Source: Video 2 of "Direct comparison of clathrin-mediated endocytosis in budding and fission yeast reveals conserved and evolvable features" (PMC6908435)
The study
The authors film fluorescently tagged endocytic proteins in living budding and fission yeast, compare their numbers and dynamics at endocytic sites, and use mutants to test how actin assembly there is activated.

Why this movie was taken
It tests one activator of the Arp2/3 complex, the fission yeast WASp protein Wsp1. These S. pombe cells carry Wsp1 without its C-terminal CA motif, which binds and activates Arp2/3; the mutant protein is GFP-tagged (GFP channel, green). Fim1-mCherry (fimbrin, an actin filament crosslinker; mCherry channel, red) reports the actin network at endocytic sites. Overlap looks yellow. Single two-colour panel, wide-field, focused on the equatorial plane, room temperature. Each image pair took 400 ms; the stated frame interval is 460 ms. The printed clock runs from 0 to 44 s in the frames supplied. No scale bar. Video 1 is the companion with full-length tagged Wsp1.

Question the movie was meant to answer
Without the Wsp1 CA motif, how do Wsp1 and actin patches behave over time, in appearance, duration and position?

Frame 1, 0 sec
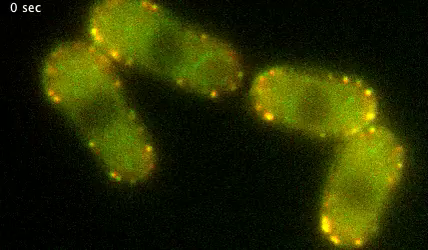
Fission yeast take up plasma membrane at cortical endocytic sites. A clathrin coat gathers there, then branched actin bends the membrane inward against high turgor and drives the vesicle into the cell. Arp2/3 nucleates those branches when activators engage it, chiefly Wsp1 and the type I myosin Myo1, and fimbrin (Fim1) crosslinks the filaments. In normal fission yeast, Wsp1 arrives just before the actin, and the whole patch assembles, moves inward and disperses within tens of seconds. Here Wsp1 lacks its CA motif, so it may still be recruited but should not activate Arp2/3 directly. The test is whether actin still assembles, and whether patches then linger or fail to leave the cortex.

At the start, the truncated Wsp1 still reaches the cortex and Fim1 marks actin there: many spots carry both proteins, so the CA motif is not essential for either to accumulate. Another activator, probably Myo1, may supply the branching. Some sites are richer in Wsp1 and others in Fim1, as expected if they are at different stages. Patches crowd toward the cell ends, so polarity looks preserved, and none form a mid-cell band like that of dividing cells. Both proteins also fill the cytoplasm as a diffuse pool. One frame cannot show lifetime or inward movement.

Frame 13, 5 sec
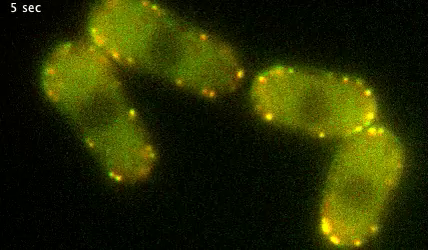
Endocytic sites are still turning over, and truncated Wsp1 still arrives before the actin. At the tip of the upper cell and on the sides of two others, faint Wsp1-rich spots brighten within a few seconds and then gain Fim1. New Wsp1-dominated spots also appear at one cell's end and where two cells touch, probably younger sites whose actin has yet to build. So recruitment, presumably through other parts of Wsp1, and the order of assembly survive loss of the CA motif, and some other activator, plausibly Myo1, must be supporting this actin.

Disassembly happens too: several patches that carried both proteins at the start have faded, including some near the ends of the left cell. Other strong patches keep both proteins and stay in place at the cortex, with no clear inward step. That could mean weak or delayed internalization, but five seconds is within a normal patch's lifetime, so it does not yet show stalling.

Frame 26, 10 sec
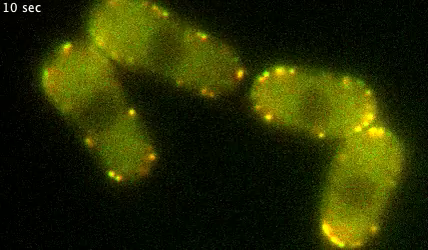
Sites that recruited truncated Wsp1 earlier are now building actin, which strengthens the case that Wsp1-first order survives without the CA motif. At the near end of the middle cell, Wsp1-rich spots brighten and gain Fim1 over about five seconds. The Wsp1-dominated spot where two cells touch does the same, and a faint site at the top of the left cell grows into a strong patch carrying both proteins. Myo1 remains a plausible source of Arp2/3 activation there.

Removal is uneven. Patches on the lower flank of the upper cell, near its neighbour, fade, so actin networks can still disassemble. Others hold both proteins at the same cortical position throughout, including one on the left cell's side, the pair at its lower end and one on the middle cell's lower side. None makes a clear inward step, which fits weak force production, but ten seconds is still too short to call them stalled. At the crowded lower tip of the right cell, neighbouring patches blur into a band, so individual lifetimes cannot be read there.

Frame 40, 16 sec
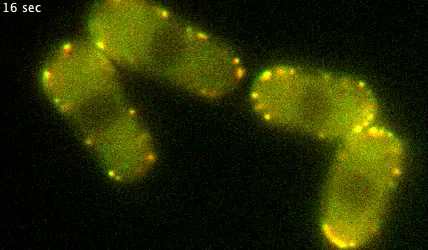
Endocytic sites now run through the sequence quickly enough to time roughly. On the far shoulder of the middle cell, truncated Wsp1 appears at about 12 s, brightens, and gains Fim1 by about 15 s. A site on the right cell's outer side makes the same switch within a few seconds and ends up Fim1-rich. Even without the CA motif, then, actin follows Wsp1 by only seconds at these sites, presumably through Myo1-driven Arp2/3 activation. New Wsp1-rich sites on the left cell's side and beside the cell contact have yet to gain much Fim1.

The older patches are not permanently stuck: those on the middle cell's lower side and the left cell's inner side dim where they sit, and one of the left cell's lower pair nearly disappears. No clear inward run precedes this fading, which fits disassembly without productive internalization, though short movements would escape detection. At the left cell's top, Fim1 extends slightly inward of Wsp1, perhaps because the network is growing away from its membrane-bound activators. The right cell's tip band persists.

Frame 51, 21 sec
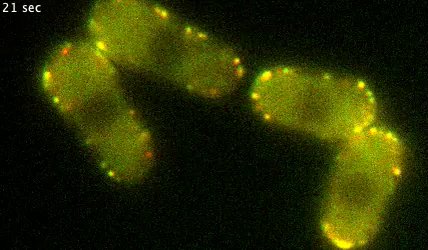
Several sites now reach the end of their sequence, and Wsp1 leaves before the actin. At the left cell's top and on the side of its lower end, patches that carried both proteins lose truncated Wsp1 within a few seconds, leaving Fim1 slightly inward of the original spot. The shift is less than a tenth of the cell's width, and at the top most of the Wsp1 stays at the membrane while the Fim1 moves. Known patch behaviour suggests that activators at the membrane are left behind as the network moves in with the vesicle, so some internalization may survive here. A detached or shrinking network could look the same. This softens my earlier reading that patches simply fade in place.

New sites keep starting: two Wsp1-rich spots form at about 18 s on the middle cell's far end, and Fim1 is detectable at both by about 20–21 s, though still weaker than Wsp1. The sites beside the cell contact and on the left cell's side, which were Wsp1-rich at 16 s, have both gained Fim1 within about 1–3 s of Wsp1 rising. A site that keeps more Wsp1 than Fim1 is therefore not one where actin fails to start. Several patches at the middle cell's near end persist at the cortex, as does the right cell's tip band.

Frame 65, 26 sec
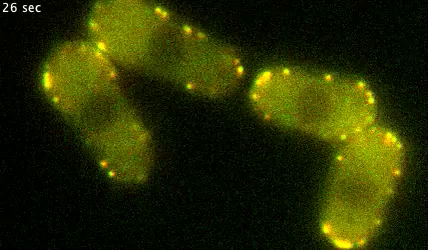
Truncated Wsp1 still starts new sites, and actin follows promptly. The clearest case is on the right cell's inner flank: Wsp1 appears at about 21–22 s on a nearly empty stretch of membrane, gains Fim1 within roughly 1–2 s, and stays put. A site on the upper cell's lower flank, begun at about 20 s, likewise gains Fim1 within about a second and brightens at the membrane until 26 s. The two sites on the middle cell's far end, which were already gaining Fim1 at 20–21 s, now hold both proteins strongly. The order and short delay thus survive without CA-driven nucleation, so whatever starts actin here, perhaps Myo1 or the filament-seeding activator Dip1, is active soon after Wsp1 arrives.

The Fim1-only remnants at the left cell's top and lower side dim away by 26 s without travelling deeper. Actin disassembly therefore still works, while the lack of a run into the cytoplasm argues against robust internalization at these sites; loss out of focus remains possible. Patches at the cell contact also fade as a new Wsp1 spot forms nearby. The left cell's large side patch and the right cell's tip band persist, perhaps as overlapping successive sites.

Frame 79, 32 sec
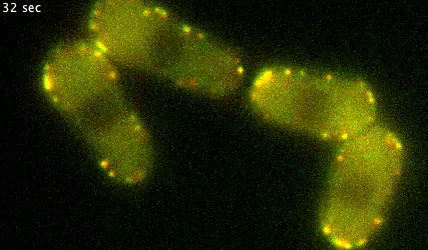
Without the CA motif, endocytic sites in the same field now meet different fates. On the upper cell's lower flank, a patch that held both proteins at the membrane until about 27 s moves inward with them, by roughly a tenth of the cell's width in two seconds, as Wsp1 dims. Both signals then vanish almost at once, just before 30 s, leaving only weak Fim1 along the membrane. The inward step shows that some actin networks here can still move off the cortex; the abrupt loss probably means the patch left the focal plane.

The right cell's inner-flank site, begun at about 22 s, does not move. It carries both proteins until about 30 s, then becomes Fim1-rich in place. A patch on the middle cell's upper side makes the same change and dims. There the activator probably dissociates while crosslinked filaments await disassembly, with too little force for a deep invagination.

Initiation continues: the Wsp1 spot near the cell contact gains Fim1 within about a second of appearing at about 25 s, and another forms beside it at about 30 s. The left cell's large side patch and the right cell's tip band persist.

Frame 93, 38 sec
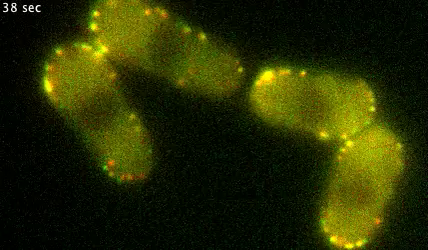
Two networks now move off the membrane, although most stay. On the upper cell's lower flank, a Fim1 spot with hardly any Wsp1 appears near the membrane at about 33 s and runs inward by about a fifth of the cell's width before fading at about 37–38 s. This is the clearest run so far, and it fits an internalizing vesicle, either a new one or one that re-entered focus. At the left cell's lower end, a patch that had held both proteins since about 21 s loses most of its Wsp1 at about 34 s and shifts inward by roughly a seventh of the cell's width in about two seconds, a little Wsp1 travelling with the Fim1. It then stops, while fresh Wsp1 gathers at the membrane outside it. The remaining activators can therefore still support productive force at some sites.

Other sites complete the cycle without moving. The right cell's inner-flank site, which recruited truncated Wsp1 at about 22 s, keeps its Fim1 in place and dims to a faint remnant by 38 s, a lifetime of roughly 16 s. Fim1 on the right cell's lower outer side also stays put after Wsp1 declines. Along the left cell's lower tip, neighbouring patches lose Wsp1 at different moments and are Fim1-rich by 38 s. Beside the cell contact, a Wsp1 spot begun at about 34 s gains Fim1 within about a second.

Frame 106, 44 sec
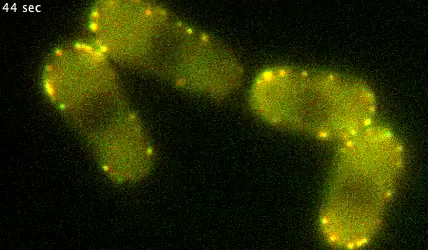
Truncated Wsp1 keeps starting sites, and actin networks keep dispersing, to the end of the recording. On the left cell's lower end, the internal Fim1 spot dims away by about 42 s with little further movement, and the Fim1-rich row at the tip fades to faint remnants. The Wsp1-rich site just outside that spot gains Fim1 by about 39–40 s and carries both proteins strongly by the end, so this cortical region is reused for successive patches. The Fim1 remnant on the right cell's lower outer side also fades in place.

Actin still follows Wsp1 quickly: a new site on the right cell's outer flank gains Fim1 within about a second of appearing at about 42 s, and Wsp1 spots on the left cell's outer side and at the right cell's upper end gain weaker Fim1 within roughly 2–3 s.

Over 44 s, then, recruitment, assembly order and turnover survive loss of the CA motif, presumably with Myo1 and other activators engaging Arp2/3. Inward movement is the step that suffers: most actin patches stay at the membrane, and only a few move in. In the companion movie with full-length Wsp1, most Fim1 patches leave their starting position, so the shortfall is a real difference between the two fields.

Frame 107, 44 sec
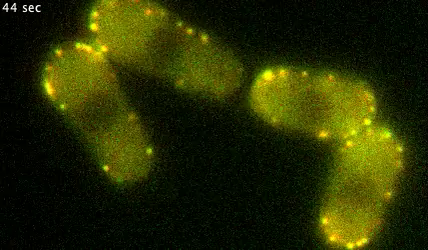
The endocytic sites did not visibly change over this last step, which is only about half a second. Patches carrying both truncated Wsp1 and Fim1, including those beside the cell contact, on the middle cell's lower side, at the left cell's lower end and along the right cell's lower tip, keep their positions and roughly the same balance of the two proteins. The young sites on the left cell's outer side and at the right cell's upper end remain richer in Wsp1, with Fim1 present but weaker. Small brightness differences are within frame-to-frame flicker.

This fits the pace seen earlier, in which recruitment, actin build-up and Wsp1 loss each take one to several seconds, presumably set by how fast Arp2/3 is activated and filaments turn over. An interval this short cannot test for stalling or slow inward movement, so the reading of continued turnover with few inward moves is unchanged.

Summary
Fission yeast endocytic sites recruit Wsp1, build Arp2/3-branched actin crosslinked by Fim1, and normally drive a vesicle inward against turgor. Here Wsp1 lacking its CA motif still gathers at the cortex, mostly near the cell ends, from 0 s to 44 s, and actin still follows. Wsp1 usually appears first, and Fim1 joins about 1 s later at a typical site and within about 2.5 s at most (right cell's inner flank, 21–23 s; middle cell's far end, 18–21 s). Other activators must support this actin, probably Myo1, with Dip1 seeding filaments; neither is labelled here.

Wsp1 then often leaves first and Fim1 outlasts it (left cell, 21 s; right cell's inner flank, 30 s). Most remnants dim in place, but a few move inward: upper cell's lower flank at 27–29 s and again at 33–37 s, and left cell's lower end at 33–36 s. The left cell's side patch and the right cell's tip band persist much longer, perhaps as overlapping successive sites.

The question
In appearance, Wsp1 and Fim1 still form discrete cortical patches, Wsp1 first. In duration, patches turn over but are slower: Fim1 patches followed from start to finish lasted about 16 s (median of 43), against about 11 s (median of 68) in the companion movie with full-length Wsp1, tracked the same way. Merging of neighbours in crowded tips may inflate the long values. Position is the most striking difference. Only about one in five of these Fim1 patches ended more than about a twentieth of a cell width from where it began, against about three in five with full-length Wsp1. Wsp1 itself also moved less, by about a third of the control distance. So the CA motif matters more for moving the network off the membrane than for starting actin, but internalization is reduced rather than abolished. An independent study of wsp1ΔCA cells likewise found fewer internalized patches and slower Fim1 assembly, 6.7 s against 5.1 s (PMC7707826). One field per strain, with different imaging noise, limits the exact figures.

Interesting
1. Actin onset is not delayed where Wsp1 arrives: Fim1 follows by about 1 s, no longer than the roughly 2 s measured with full-length Wsp1. Onset therefore seems not to wait for CA-driven nucleation. The same independent study reports 40% fewer new patches per unit time in wsp1ΔCA cells (PMC7707826), so the defect may lie in how many sites start, not in how fast they start. Confidence is moderate. Test: image Dip1 or Myo1 with Fim1 in this mutant and compare delays and initiation rates.

2. Truncated Wsp1 may be poorly coupled to the moving network. At the left cell's top (19–22 s) most Wsp1 stays at the membrane as Fim1 shifts in, yet a little travels with Fim1 at the upper cell's flank (27–29 s) and the left cell's lower end. In the companion movies, full-length Wsp1 moves part of the way inward and Myo1 hardly moves; Myo1 staying at the membrane agrees with earlier work (PMC4527290). Fresh Wsp1 recruited outside an old network could look the same. Confidence is low. Test: track both proteins with a coat or membrane marker.

3. The clear inward moves occur only in the left and upper cells, none in the middle and right cells. Turgor, Myo1 level or cell-cycle stage could set whether the weakened actin machinery suffices, but so few events may be chance. Confidence is low. Test: score internalization per cell in many cells, then repeat with sorbitol to lower turgor.

